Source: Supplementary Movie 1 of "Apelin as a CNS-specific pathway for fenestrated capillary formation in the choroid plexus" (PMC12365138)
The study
The authors use live zebrafish embryos and larvae to ask how different kinds of brain blood vessel form, in particular the fenestrated (porous) capillaries of the choroid plexus and the neighbouring blood-brain-barrier vessels, and test what Apelin signalling does in this.

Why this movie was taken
It is the wild-type reference for a matching movie of an apln mutant, filmed to follow endothelial cell behaviour while the vessels of the hindbrain (myelencephalic) choroid plexus develop. Tg(kdrl:Hsa.HRAS-mCherry) marks endothelial cell membranes (shown in grey/white); Tg(fli1a:nEGFP) marks endothelial nuclei (green). Single panel, confocal projection, of the dorsal brain; anterior appears to be left (inferred, not labelled). The vessels of interest are the midline dorsal longitudinal vein (DLV) and the paired posterior cerebral veins (PCeVs). Filmed from 45 to 67 hours post fertilization at 28.5 °C; the printed clock runs from 0 to about 22 h 22 min over 63 frames, about 22 min apart if evenly spaced. Scale bar 50 µm.

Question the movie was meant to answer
How, where and when do the vessels of this region form in a wild-type animal, and how do their endothelial cells behave?

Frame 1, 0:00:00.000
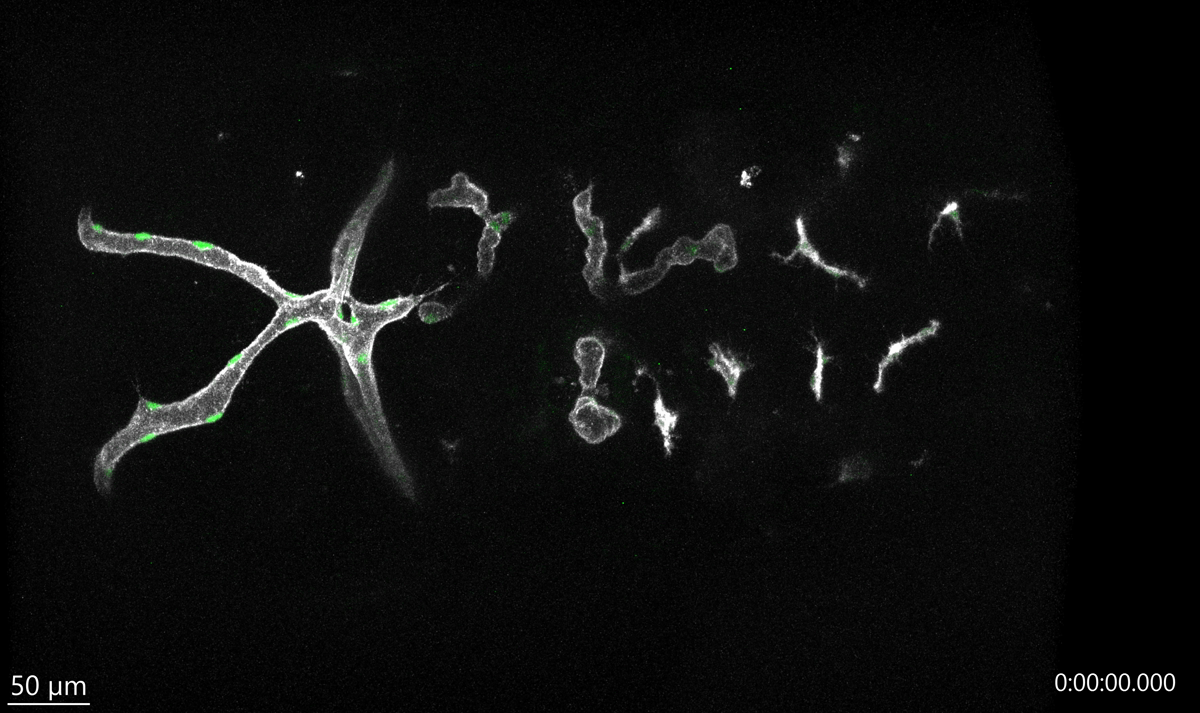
The system is the venous network over the zebrafish hindbrain, where the roof develops into the choroid plexus, which makes cerebrospinal fluid. In mature choroid plexus, fenestrated capillaries let plasma solutes reach the epithelium, while neighbouring brain vessels seal into a blood-brain barrier. Endothelial cells build such networks by sprouting: a tip cell probes with filopodia, followers keep it connected, and the branch fuses with another vessel and opens a lumen. Apelin is a secreted peptide that promotes tip-cell filopodia and sprout elongation in zebrafish trunk vessels (PMC7567607). This wild-type animal sets the normal course against which the apln mutant will be compared.

At 45 hpf two anterior veins, by position the mesencephalic veins, are already wide tubes, with kdrl-driven membrane signal outlining their walls and fli1a-marked nuclei flattened along them. They meet a transverse pair, probably the middle cerebral veins, in a midline hub. Two nuclei border a small gap there; fate-mapping work finds the middle cerebral vein lying against the mesencephalic artery at this stage, before the two intermingle (PMC13078597), so the gap may be the space between them. From the hub's posterior side a tapering sprout reaches posteriorly, its tip bearing filopodia and a nucleus near its base; this is probably the DLV, which in other work starts from the middle cerebral vein at this junction (PMC13078597). No continuous DLV or PCeV path is visible behind it. The paired posterior pieces, some apparently hollow, others thin and spiky, are probably hindbrain central arteries and their sprouts, seemingly isolated because their deeper connections lie outside the projection.

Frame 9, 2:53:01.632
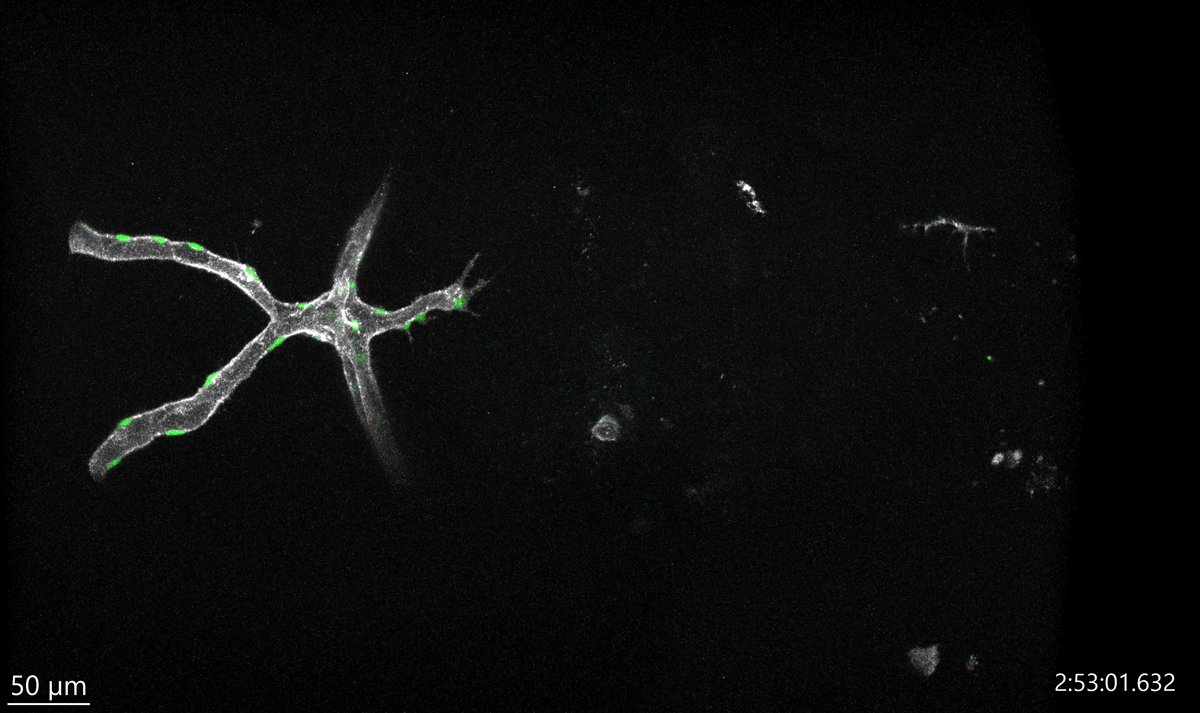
The DLV is now growing by collective sprouting: a tip cell leads posteriorly while follower cells lengthen and widen the stalk behind it. The solid part of the sprout gains roughly 30 µm in under three hours, about 10 µm per hour. Its founding cell probably divides first: at 0:21 the single sprout nucleus breaks into faint specks while the cell's membrane brightens and draws in, and by 0:43 two nuclei have replaced it, together about as large as the original. One becomes the leading nucleus and the other stays in the stalk. A further nucleus slides out of the hub wall along the stalk from about 1:30, so the vessel also recruits cells by migration. The single long filopodium has given way to several splayed ones, so the tip cell is probably sampling guidance cues in several directions; Vegfs are needed for normal DLV growth in other work (PMC7840183). The stalk's paired membrane outlines suggest a lumen following close behind. The small gap in the hub narrows to a slit but is not lost.

The posterior vessel pieces shrink on both sides, and nearly all are lost. Hollow segments shorten into rounded ends without nuclei visibly fragmenting, and deep vessels in the same place vanish just as early in the matching mutant film, so they probably sank below the imaged volume, though regression remains possible.

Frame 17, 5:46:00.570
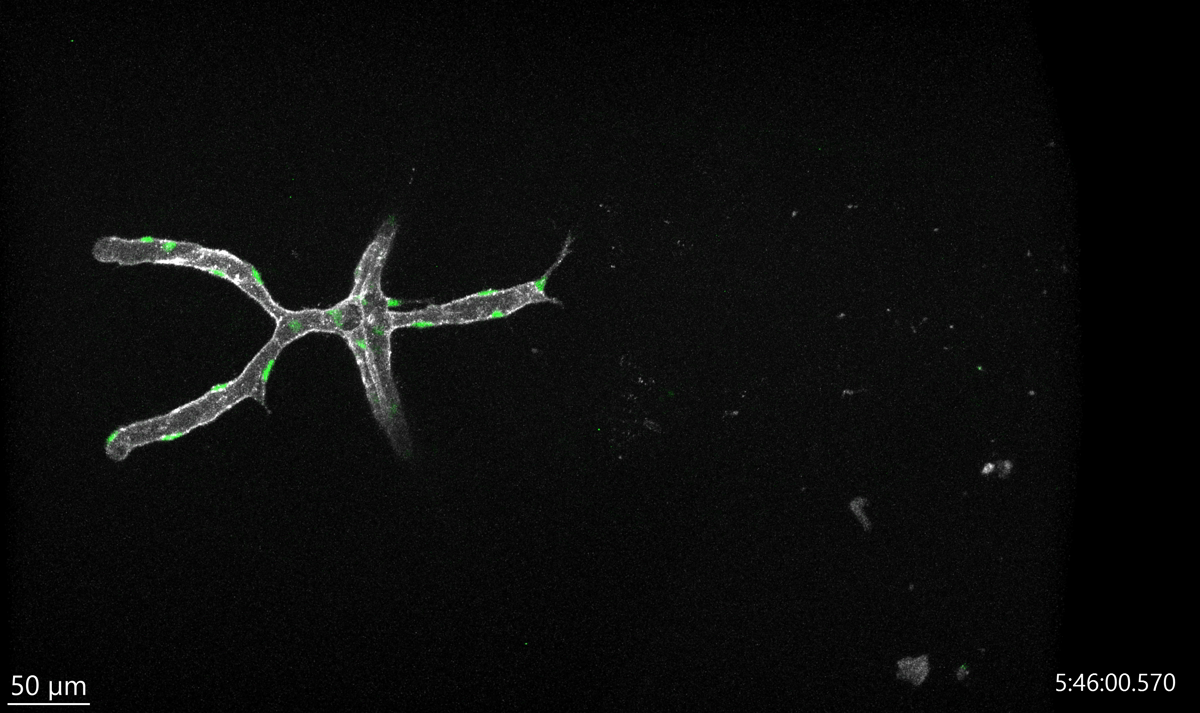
The DLV is still extending posteriorly as a sprout, and the stalk is now a hollow vessel. Measured from the hub, it gains roughly 40 µm, about 13 µm per hour. At about 4 h a swollen segment sits just behind the tip cell, with a narrower neck nearer the hub; by 5:24 the tube is evenly wide almost to the tip. The lumen probably expands through fluid entering from the hub veins while the wall cells rearrange. Stalk nuclei spread apart, and the one that is added slides in from the hub wall at about 4:40, so cell elongation and migration probably drive this extension more than division. The tip cell narrows its search to one dominant forked filopodial process.

Other cells also test sprouting. Both anterior veins form nucleated lateral spurs; one retracts and the other persists. Beside the DLV base, a nucleated cell on the posterior wall of the middle cerebral vein now extends a thin process posteriorly, possibly a new branch.

The hub gap stays open between its bordering nuclei until about 5 h and is gone by 5:24, as the two vessels there press together or fuse.

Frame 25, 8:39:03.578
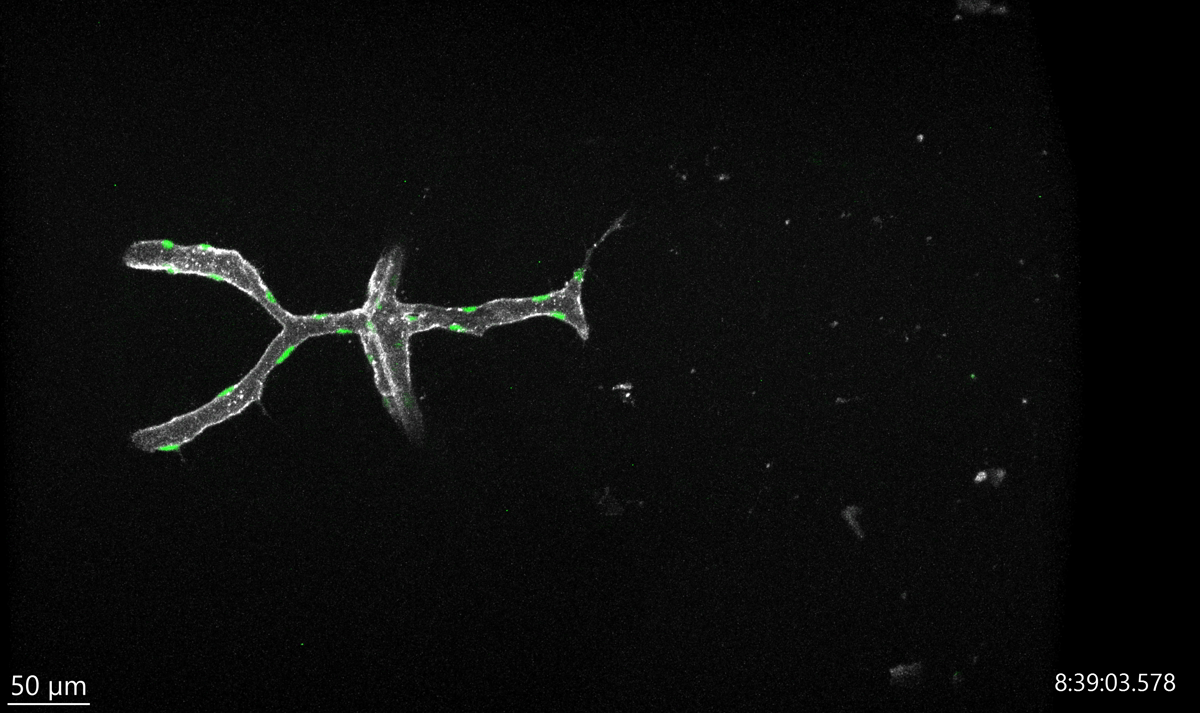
The DLV sprout is changing from a single leading end into a forked one. Its stalk gains only about 15 µm from the hub, roughly 5 µm per hour, while two opposed arms widen at its front from about 7 h. The nucleated arm sends a long filopodial process to one side; the other ends bluntly, with no clear nucleus of its own. Endothelial cells are probably turning laterally toward future PCeV connections, but no partner vessel is visible.

Near the hub, the accessory sprout is merging into the DLV. Its process meets the stalk by about 6 h, enclosing a slit that shortens steadily but is still open at 8:39, now bordered by a nucleus at its hub end. The sprout's own nucleus slides posteriorly into the DLV wall. The vessel thus recruits a neighbouring cell without visible division, probably by rearranging junctions. A filopodial spur on the opposite side of the stalk appears and largely retracts, showing that follower cells also explore.

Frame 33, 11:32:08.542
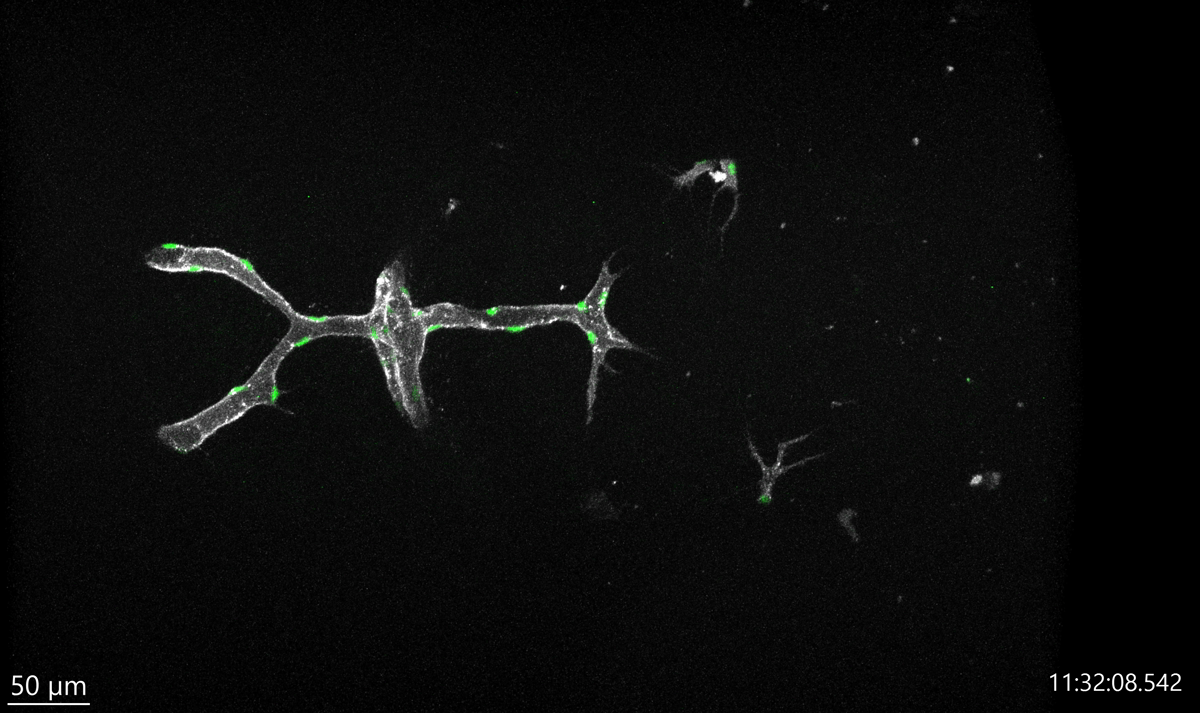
The DLV front has nearly stopped advancing and is branching instead, as possible partner vessels rise on both sides. The stalk gains only a few micrometres, while the formerly blunt arm thins into a process roughly 45 µm long. A third, posterior process forms by merging: two short protrusions from this arm meet at their tips at about 10 h, enclose a small opening, and fill it in by 10:48. The nucleated arm's long filopodium shortens. The three leading nuclei shift into the fork with no visible division, so migration and reshaping probably supply these branches.

Two separate endothelial sprouts appear lateral to the midline, first as small fragments and then as nucleated cells with branching filopodia. They are probably PCeV precursors climbing toward the DLV: fate mapping traces PCeV tip cells to a deep lateral vein junction and on into the posterior plexus vessels (PMC13078597). Central artery sprouts cannot be excluded. The filopodia point partly toward the midline, but tens of micrometres still separate them from the DLV.

A nucleus has entered the anterior vein's surviving spur, supporting a true branch. At the DLV base the slit shrinks beside its bordering nucleus and is gone by 10:27, completing the accessory cell's merger.

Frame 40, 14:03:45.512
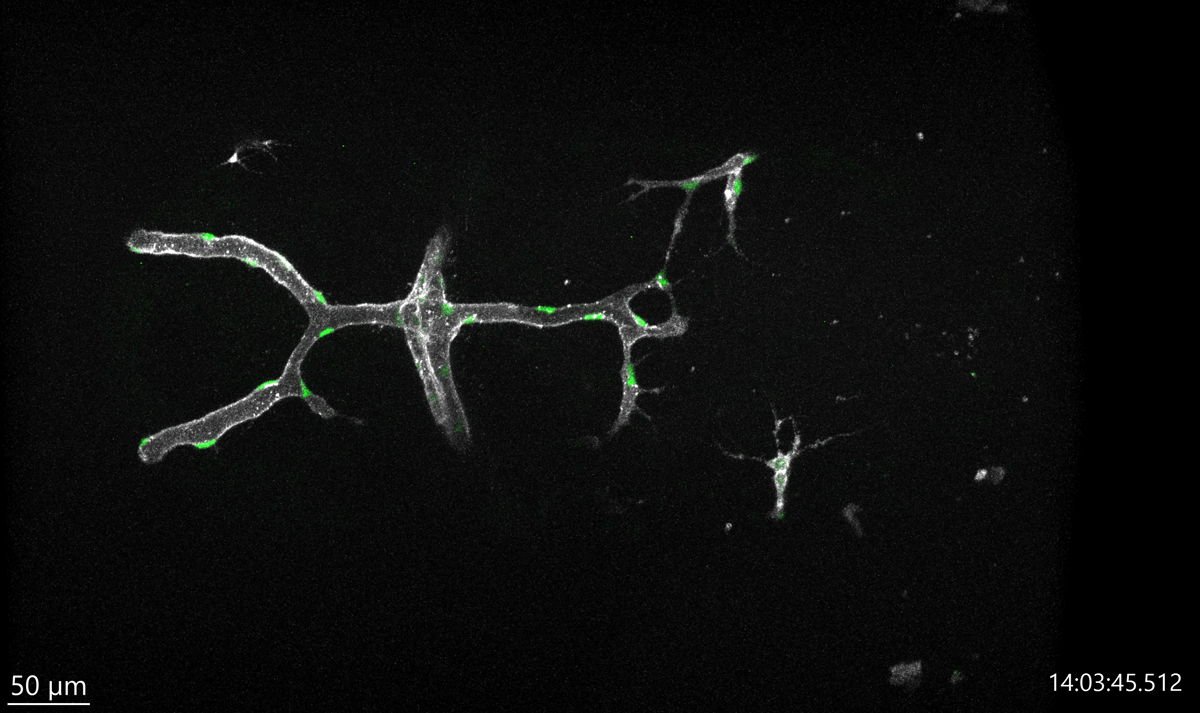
The DLV is now joining a lateral sprout, shifting from outgrowth to network assembly by anastomosis. By about 13 h, hair-thin processes bridge the DLV's nucleated arm and the nearer lateral sprout. By 14:03 one has thickened into a membrane strand, with nuclei near both ends. This supports real contact rather than overlap in depth, though no lumen is visible in it. In other zebrafish vessels, touching filopodia form a junctional ring and a luminal pocket before a lumen opens through (PMC8380458).

At the fork, the same arm and the posterior arm link by about 13 h, enclosing a loop roughly 30 µm across that narrows as its walls thicken. The opposite arm widens, and a nucleus moves into it. It still lacks a partner, about 50 µm away. The lateral sprout on that side climbs into view with one nucleus, which swells and rounds up by 13:42. At 14:03 this cell is probably dividing: its membrane brightens and its nucleus is replaced by two smaller, fainter ones in line. Proliferation may therefore add cells to this sprout. The sprout's join to the DLV on the connected side supports the PCeV-precursor reading without proving it.

The anterior vein's spur also lengthens into a tapering branch, while the DLV stalk changes little.

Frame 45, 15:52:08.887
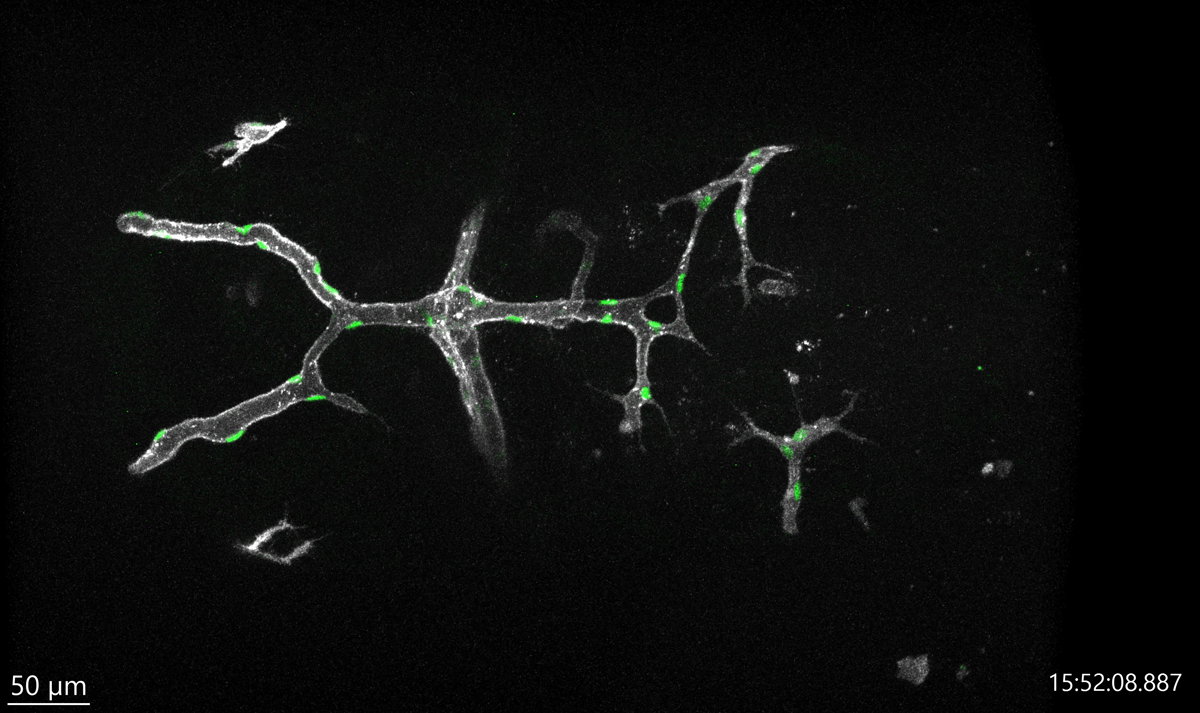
The DLV is consolidating its first lateral connection as the bridge thickens into a continuous membrane-lined link. The nucleus at the DLV arm's corner stretches along the loop wall and reaches only the base of the strand, and the partner's nucleus stays at its own end, so neither cell body has entered the bridge. Two cells are probably extending their shared junction along it; no clear lumen is visible yet. The loop at the fork shrinks to roughly two-thirds of its former width, perhaps on its way to closing as the earlier openings did.

On the opposite side, the two daughter nuclei of the probable division are separate by 14:25 and stay side by side at the branch point, while a third nucleus rises from deeper in the stalk. Both division and migration therefore supply this sprout. It consolidates its looped filopodia into a sturdier Y-shaped branch, and one daughter nucleus enters an arm of the Y. About 40 µm still separates the sprout from the DLV arm's spiky end.

Bright, filopodia-bearing fragments grow lateral to both anterior veins, one arising after the other. Their bilateral placement and faint nuclear signal in the earlier one suggest new endothelial sprouts. A smooth, hooked tube appears beside the DLV within about 40 minutes without a visible tip cell, so it is probably a deeper vessel, such as a central artery, entering the imaged volume.

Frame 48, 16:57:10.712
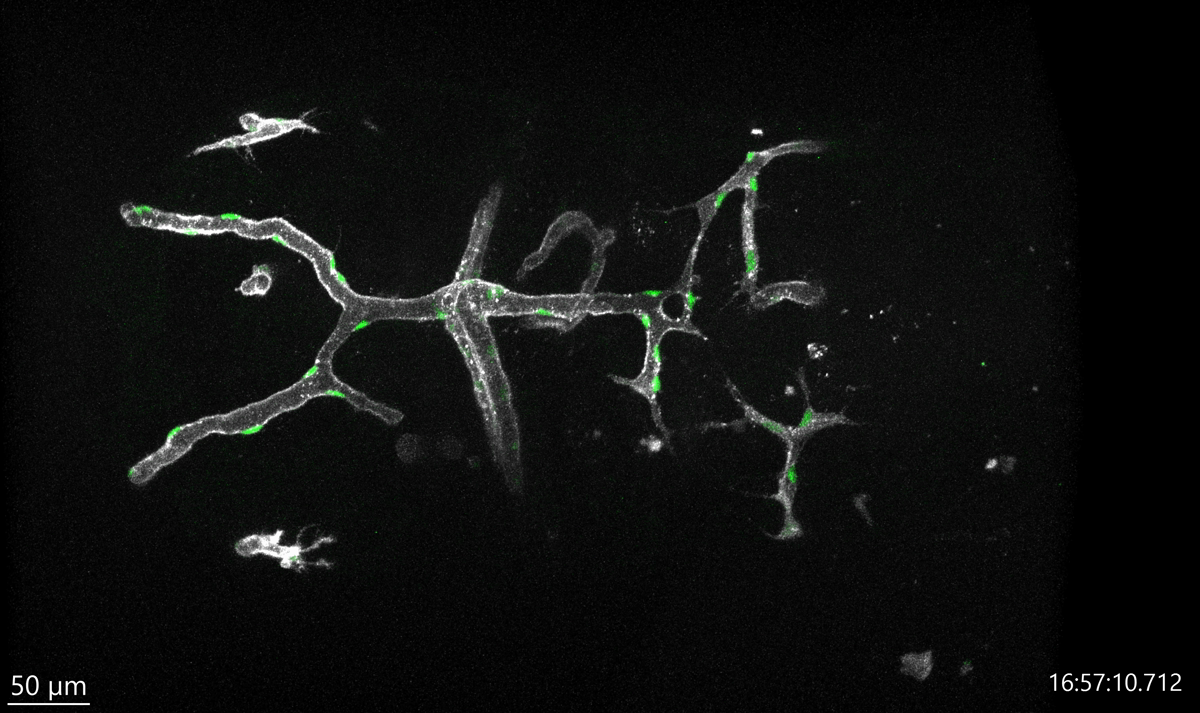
The DLV is supplying its fork with cells from its own stalk. Two stalk nuclei move posteriorly to the loop's edge, while those in the still-unpaired arm spread along it. Five nuclei can be traced throughout without a visible mitosis, so migration probably feeds these branches. The loop narrows further and rounds up, from about 18 to 13 µm across, consistent with continuing closure.

The first bridge stays thin, about 4 to 5 µm, and without a clear lumen, while the nucleus at its DLV end slides some 10 µm back along the loop wall, so the DLV cell's body is not what occupies the link.

On the opposite side, the DLV arm's blunt end narrows into a long process as the lateral sprout sends a fine filopodium toward it and a nucleus moves into that branch. Only about 20–25 µm now separates them, supporting mutual approach.

The partner sprout's posteriorly placed branch now appears to meet a hollow tube, although overlap in depth is possible. The anterior vein's spur trades its filopodial tip for a blunt, parallel-walled end, probably opening a lumen. The hooked tube lengthens, probably rising from deeper tissue.

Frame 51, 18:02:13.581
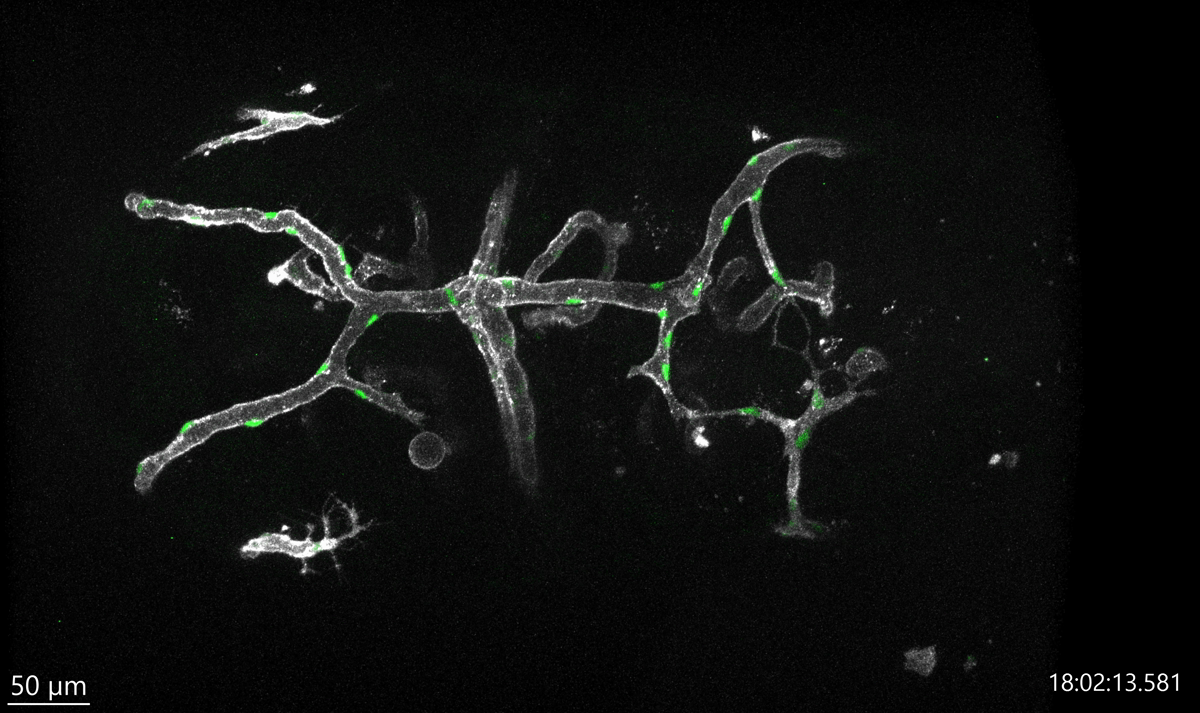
The DLV's first lateral connection is now opening as a vessel, converting a cellular bridge into a probable flow path. It begins widening by 17:18, and by 18:02 paired membrane outlines run from the DLV into the lateral sprout, with the link grown from about 5 to at least 7 µm wide, still narrower than the DLV stalk. The partner's nucleus slides roughly 15 µm along the link toward the DLV as it widens, so the wall cells rearrange while the lumen opens. The fork loop is lost from view by 17:40, so its walls have probably merged into the junction, although a rounded deeper tube rising beneath the junction partly hides the last step. Pressure from the DLV or the partner vessel may inflate the lumen, although blood flow is not visible. The partner's posterior branch instead thins, perhaps under stretch or as flow is redistributed.

On the opposite side, the approaching processes already meet by 17:18 as a fine thread, and by 17:40 a nucleus lies in a continuous strand, still without a clear lumen. That sprout also sends fine processes to the first side's posterior branch, beginning a second link across the midline.

The anterior spur narrows and becomes irregular at its tip again, weakening the earlier reading of lumen opening there. Tubes appearing without tip cells nearby probably rise from deeper tissue.

